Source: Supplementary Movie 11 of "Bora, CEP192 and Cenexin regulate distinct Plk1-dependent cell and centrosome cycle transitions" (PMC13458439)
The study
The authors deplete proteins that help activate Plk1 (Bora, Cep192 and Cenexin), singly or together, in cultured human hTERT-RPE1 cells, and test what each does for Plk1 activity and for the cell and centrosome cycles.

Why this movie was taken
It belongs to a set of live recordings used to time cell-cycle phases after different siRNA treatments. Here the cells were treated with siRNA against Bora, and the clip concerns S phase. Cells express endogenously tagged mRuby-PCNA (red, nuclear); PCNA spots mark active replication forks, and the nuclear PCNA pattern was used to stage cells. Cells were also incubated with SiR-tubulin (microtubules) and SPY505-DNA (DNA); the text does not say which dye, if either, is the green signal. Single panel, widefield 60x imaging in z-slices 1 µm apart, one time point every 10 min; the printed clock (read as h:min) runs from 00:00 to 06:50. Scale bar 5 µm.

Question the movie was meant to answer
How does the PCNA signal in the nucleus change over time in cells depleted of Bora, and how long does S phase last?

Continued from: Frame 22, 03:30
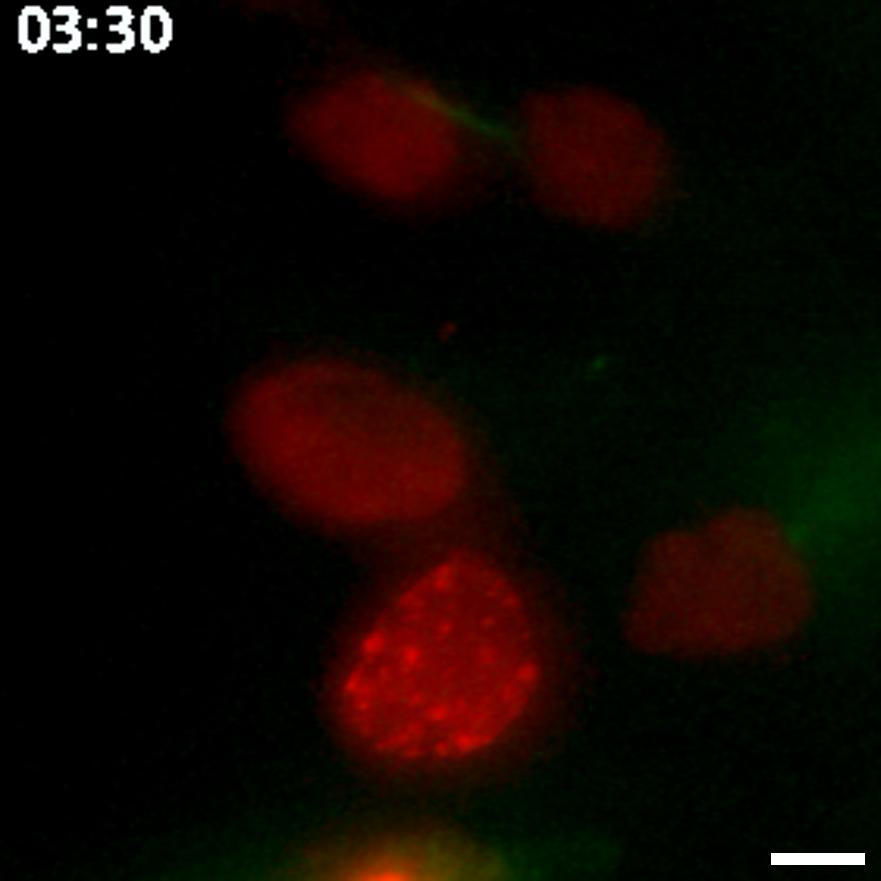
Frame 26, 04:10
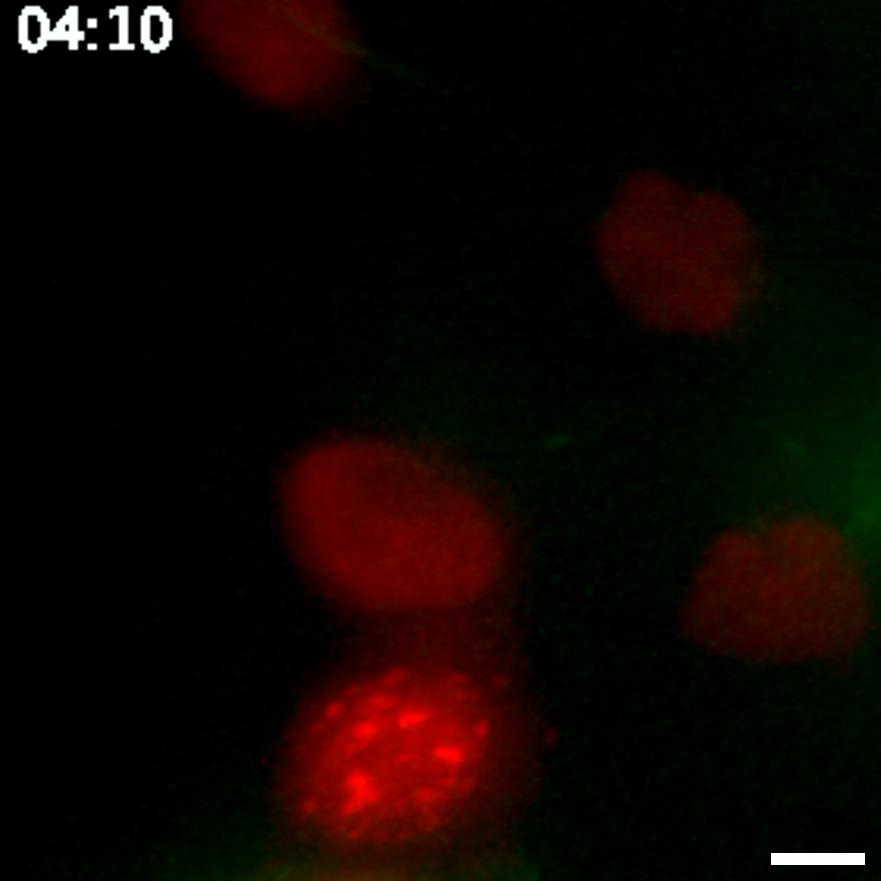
The replicating nucleus probably moves from mid toward late S. At 03:40 its PCNA foci are still numerous and modest, many along the rim. From 03:50 larger foci brighten in the interior, and by 04:10 several have become irregular patches. Forks are therefore probably concentrating in fewer, larger domains, perhaps late-replicating heterochromatin around nucleoli, although a tilt or focus change could bring such patches into view. Nuclear PCNA also climbs by about a quarter over these 40 minutes, in line with its known rise during S phase (PMC5464964). The nucleus drifts about 5 µm beside its smooth neighbour, which gains no foci. Visible replication has now lasted at least 140 minutes and its end is not in sight, so Bora siRNA has not stopped this cell from progressing through the PCNA patterns.

The midbody bridge of the recent division is fading. Its SiR-tubulin signal drops by roughly 40%, and it shifts about 7 µm toward the side where one sister left, while the sister still in view moves about 7.5 µm the other way. Probably the bridge has parted or thinned near the visible sister, but the cut itself is not seen. The bystander nucleus under the bar moves along with it.

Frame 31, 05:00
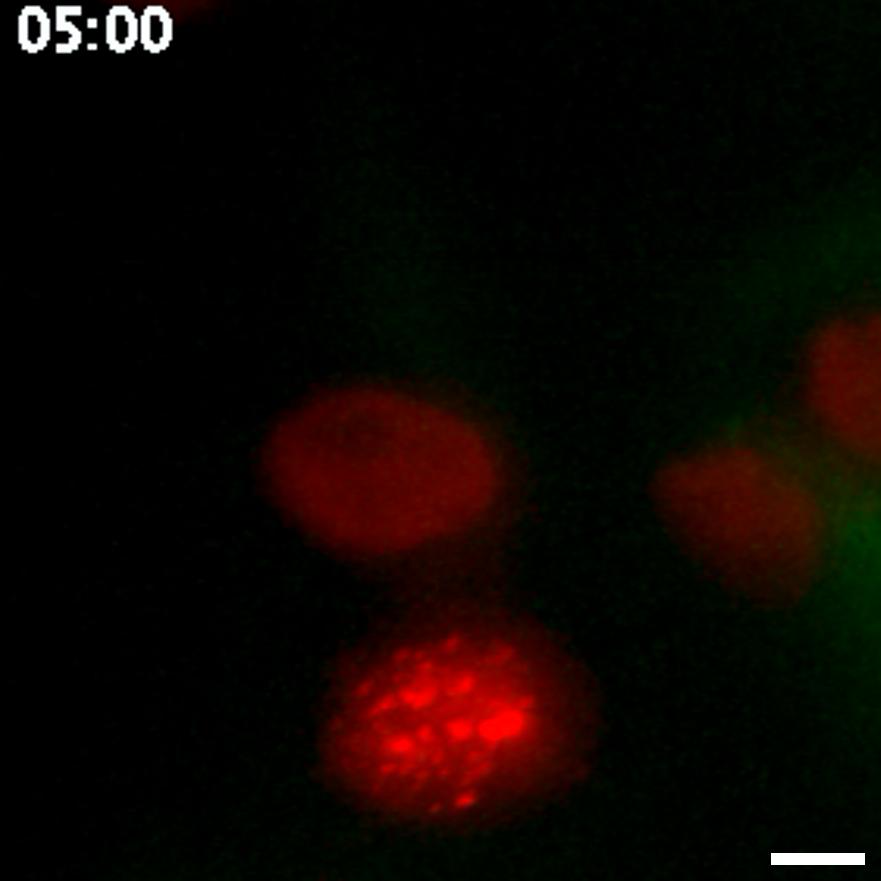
The replicating nucleus is probably well into late S, with its remaining forks gathering into fewer, larger domains. On one side, neighbouring PCNA foci crowd together at 04:30 and join by 04:50 into one patch about 2 µm long, which stays brightest at 05:00. Smaller foci persist around it, so replication continues elsewhere. The patch is perhaps a heterochromatin block, though nuclear rotation could also line up separate foci. More foci now lie in the interior, with a diffuse PCNA margin at one side that may be out-of-focus nucleus or cytoplasm. Visible replication has lasted at least 190 minutes, and the foci have not dissolved into G2.

The adjacent nucleus stays smooth around a darker, nucleolus-like area. The two right-hand nuclei halve their separation, from about 19 to 9 µm, around a region rich in the second dye, probably microtubules of cells in contact. A compact body with both signals passes beside the replicating nucleus at 04:30 and is gone by 04:40, as expected of loosely attached, dying material.

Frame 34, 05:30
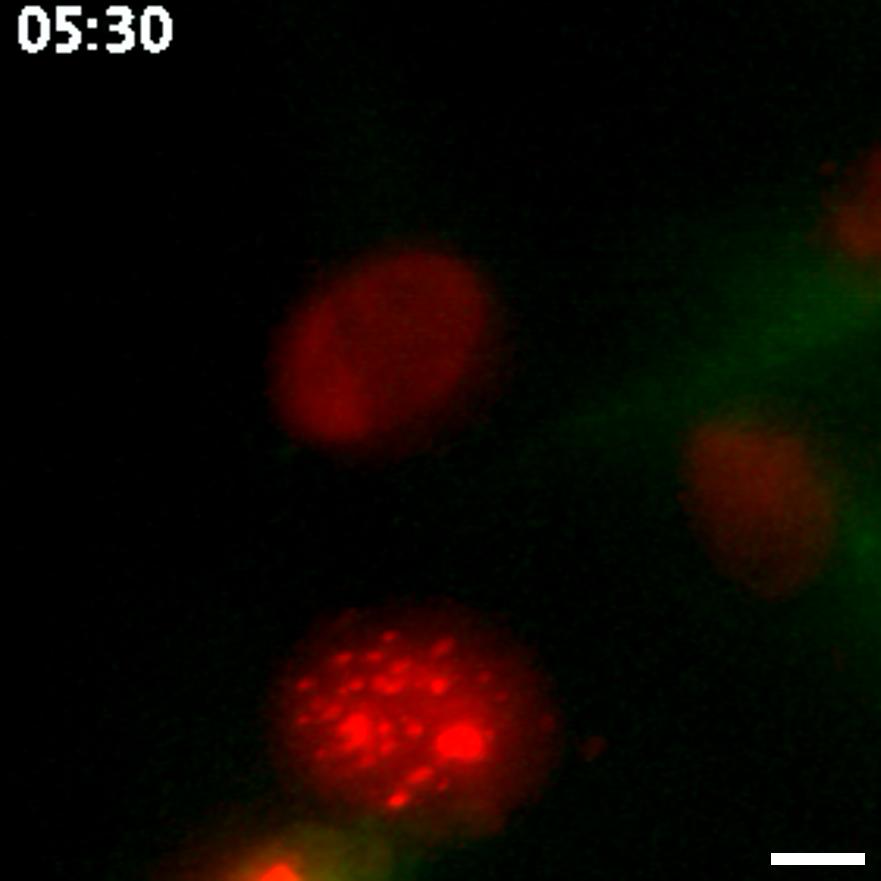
The replicating nucleus is still in mid to late S, probably finishing its large, late-firing domains. The big PCNA patch stays bright through all 30 minutes and rounds up to about 2.5 µm. On the other side, neighbouring foci gather into a second, smaller patch, and both keep roughly the same spacing as the nucleus drifts about 2.5 µm and turns slightly. This weakens my idea that rotation merely lined up separate foci. The patch is perhaps a heterochromatin block, even the inactive X, since RPE1 cells are female. Dozens of smaller foci remain, so S phase has now lasted at least 220 minutes with no G2 dissolution.

The smooth neighbour migrates about 6.5 µm away and turns. From 05:20 one side carries a brighter PCNA band, more likely a nuclear fold or thicker region than replication, because no foci form.

One right-hand nucleus leaves as another enters above it. A body with both signals and a bright PCNA core arrives beside the replicating nucleus, perhaps a dying or rounded cell.

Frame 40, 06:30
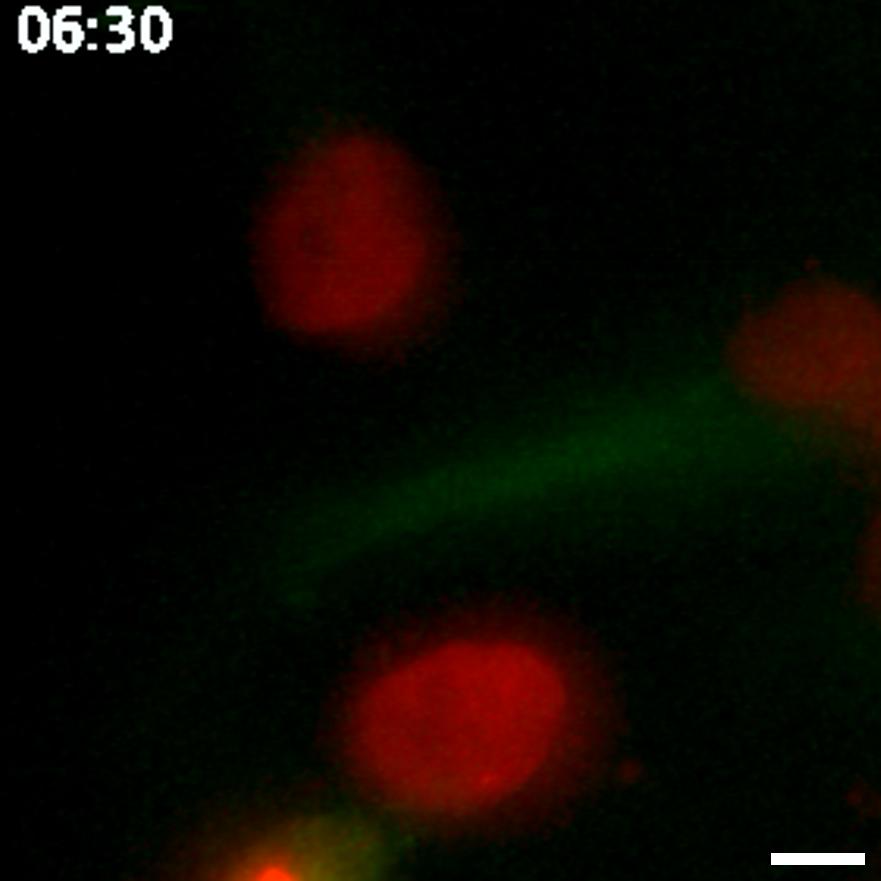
The replicating cell finishes S phase and probably enters G2. Its small PCNA foci thin out first, then the big patch breaks up from 05:50. A handful of foci remain at 06:10, one clear spot and faint traces at 06:20, and an almost smooth nucleus at 06:30. The nuclear outline stays sharp, so focus loss is unlikely. Probably the last late-firing forks meet and terminate, and the clamps are unloaded into a diffuse pool. The level between the foci does not rise as they vanish but falls by about a fifth, perhaps because out-of-focus foci had added to it. The patch outlasts most small foci, fitting late-replicating heterochromatin, but the clear spot at 06:20 is a separate focus nearer the opposite rim.

Clear replication lasted about 4.5 hours from 01:50; true S phase may be longer, since the early mottling hid its start. Bora siRNA did not prevent completion here, but slowing cannot be judged from one cell.

The neighbour's brighter PCNA band fades without foci, supporting a fold or thickness effect. A second-dye band extends roughly 15 µm between the nuclei as the right-hand nucleus follows, probably microtubules filling a protrusion.

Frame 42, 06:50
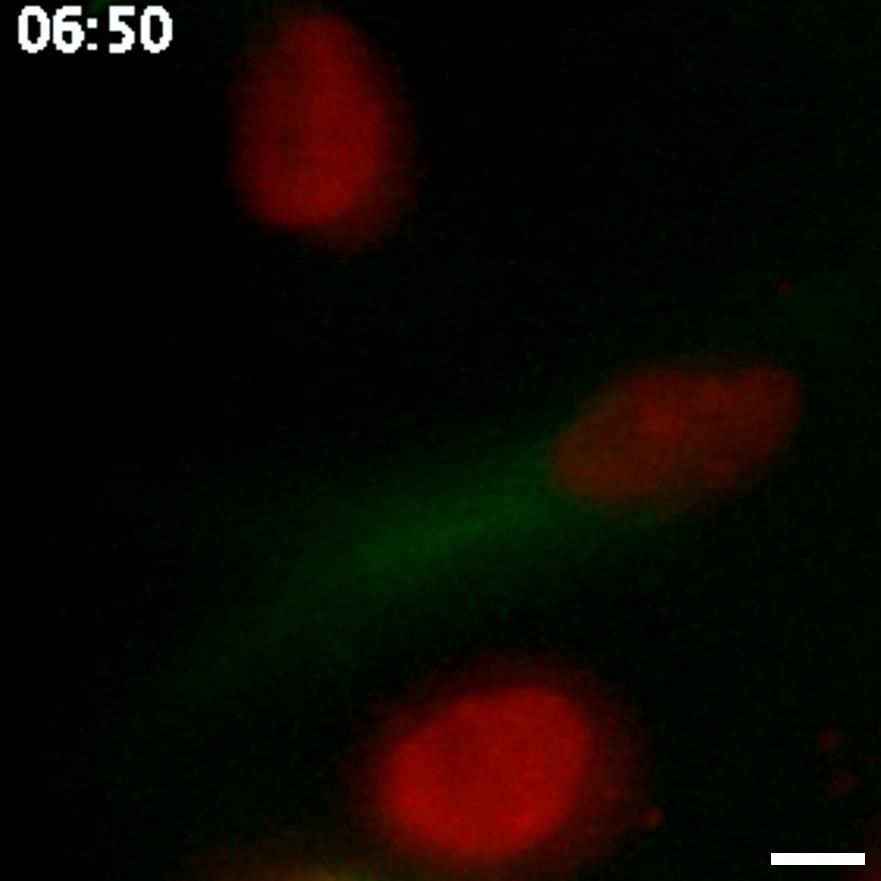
The replicating cell has now most likely completed S phase and sits in early G2. One small PCNA spot persisted near its lower rim at 06:30, fades at 06:40 and is gone by 06:50, so probably the last fork cluster terminated and released its clamps. That moves the end slightly later than I gave it and makes visible replication about 4 h 50 min, still a minimum because the start was unclear. PCNA stays evenly spread and confined to the nucleus, so the envelope is intact and mitosis has not begun. This nucleus is also brighter than its neighbours and holds nearly twice its PCNA level at 00:00, fitting PCNA accumulated through S phase. Bora's known role lies mainly in G2 and mitotic entry, which this cell has yet to go through.

The right-hand nucleus advances about 9 µm, elongated and notched, behind the second-dye band, whose tip extends further ahead. They therefore probably belong to one migrating cell with a microtubule-filled protrusion. The upper neighbour moves about 6 µm away, tapering without foci.

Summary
PCNA clamps DNA polymerase to its template, so mRuby-PCNA gathers into foci where replication forks cluster and spreads evenly when forks are gone. One nucleus, followed throughout, passes through this sequence. From 00:00 to 01:40 its PCNA is finely mottled, with dots that come and go, while its level rises steadily, so it may already be in early S. From 01:50 many small foci persist and travel with the nucleus, as chromatin-bound forks should. The foci enlarge by 03:10 and crowd the rim at 03:30. They merge into patches from 04:10, probably as forks concentrate in late-replicating heterochromatin. The largest patch forms by 04:50 and breaks up from 05:50. The last spot fades at 06:40, and by 06:50 PCNA is even inside an intact nucleus, fitting early G2. Other cells are in other phases. At 02:30 a neighbour at the top edge loses its nuclear PCNA boundary and shows a spindle; by 03:00 it has become two nuclei joined by a midbody bridge. A rounded cell seen at 00:00 probably finishes dividing by 00:40. The second signal is therefore SiR-tubulin. The remaining nuclei migrate and deform without convincing foci.

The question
The movie answers partly. In this cell treated with Bora siRNA, PCNA goes from fine mottling to small foci (02:20), then large patches (05:00), then a smooth nucleus (06:50), the order known from other human cells. Clear replication lasts about 4 h 50 min, from 01:50 to 06:40. If the mottling at 00:00 and the PCNA rise that follows it are early S, the phase lasted at least 6 h 40 min. The end is well shown, but the start is not. In the paper's siControl S-phase clip, one nucleus shows foci from about 00:20, keeps its last ones at 04:20 and is even at 04:30, with the same order of patterns. The stretch with clear foci is thus similar, and the total is longer only if the early mottling counts. One cell each, without a measure of knockdown, cannot show whether Bora loss changes S-phase length.

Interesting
1. One PCNA patch, about 2.5 µm across, stays bright for about an hour and outlasts most small foci. The control nucleus also carries a large late patch, at its rim. It could be a late-replicating heterochromatin block, perhaps the inactive X, which replicates late in RPE1 cells (PMC10442229). Its lateness is fairly certain, its identity a guess. XIST or H3K27me3 labelling with PCNA would test it.

2. Cells given Bora siRNA differ at the G2 to mitosis step. One neighbour divides here, from envelope breakdown to new nuclei within about 40 minutes, whereas the smooth nucleus that starts at the left edge shows neither foci nor mitosis for almost seven hours. In the paper's Bora G2 clip, a nucleus keeps smooth PCNA for about 16 hours after its last foci. The left nucleus could be in G1, quiescent or held in G2; its PCNA stays below the final level of the replicating nucleus, which leans toward G1 or quiescence. Uneven knockdown could explain the dividing cell. A CDK2 or FUCCI reporter, DNA content and single-cell Bora levels, against control siRNA, would separate these.

3. Early on, an intensely PCNA-bright mass tightens and loosens into grains within tens of minutes. It could be vesicles in a rounded or dying cell, though late-S chromatin remains possible. Confidence is low. Lysosome, DNA and caspase markers would decide, and counting such bodies across treatments would test any link to Bora.

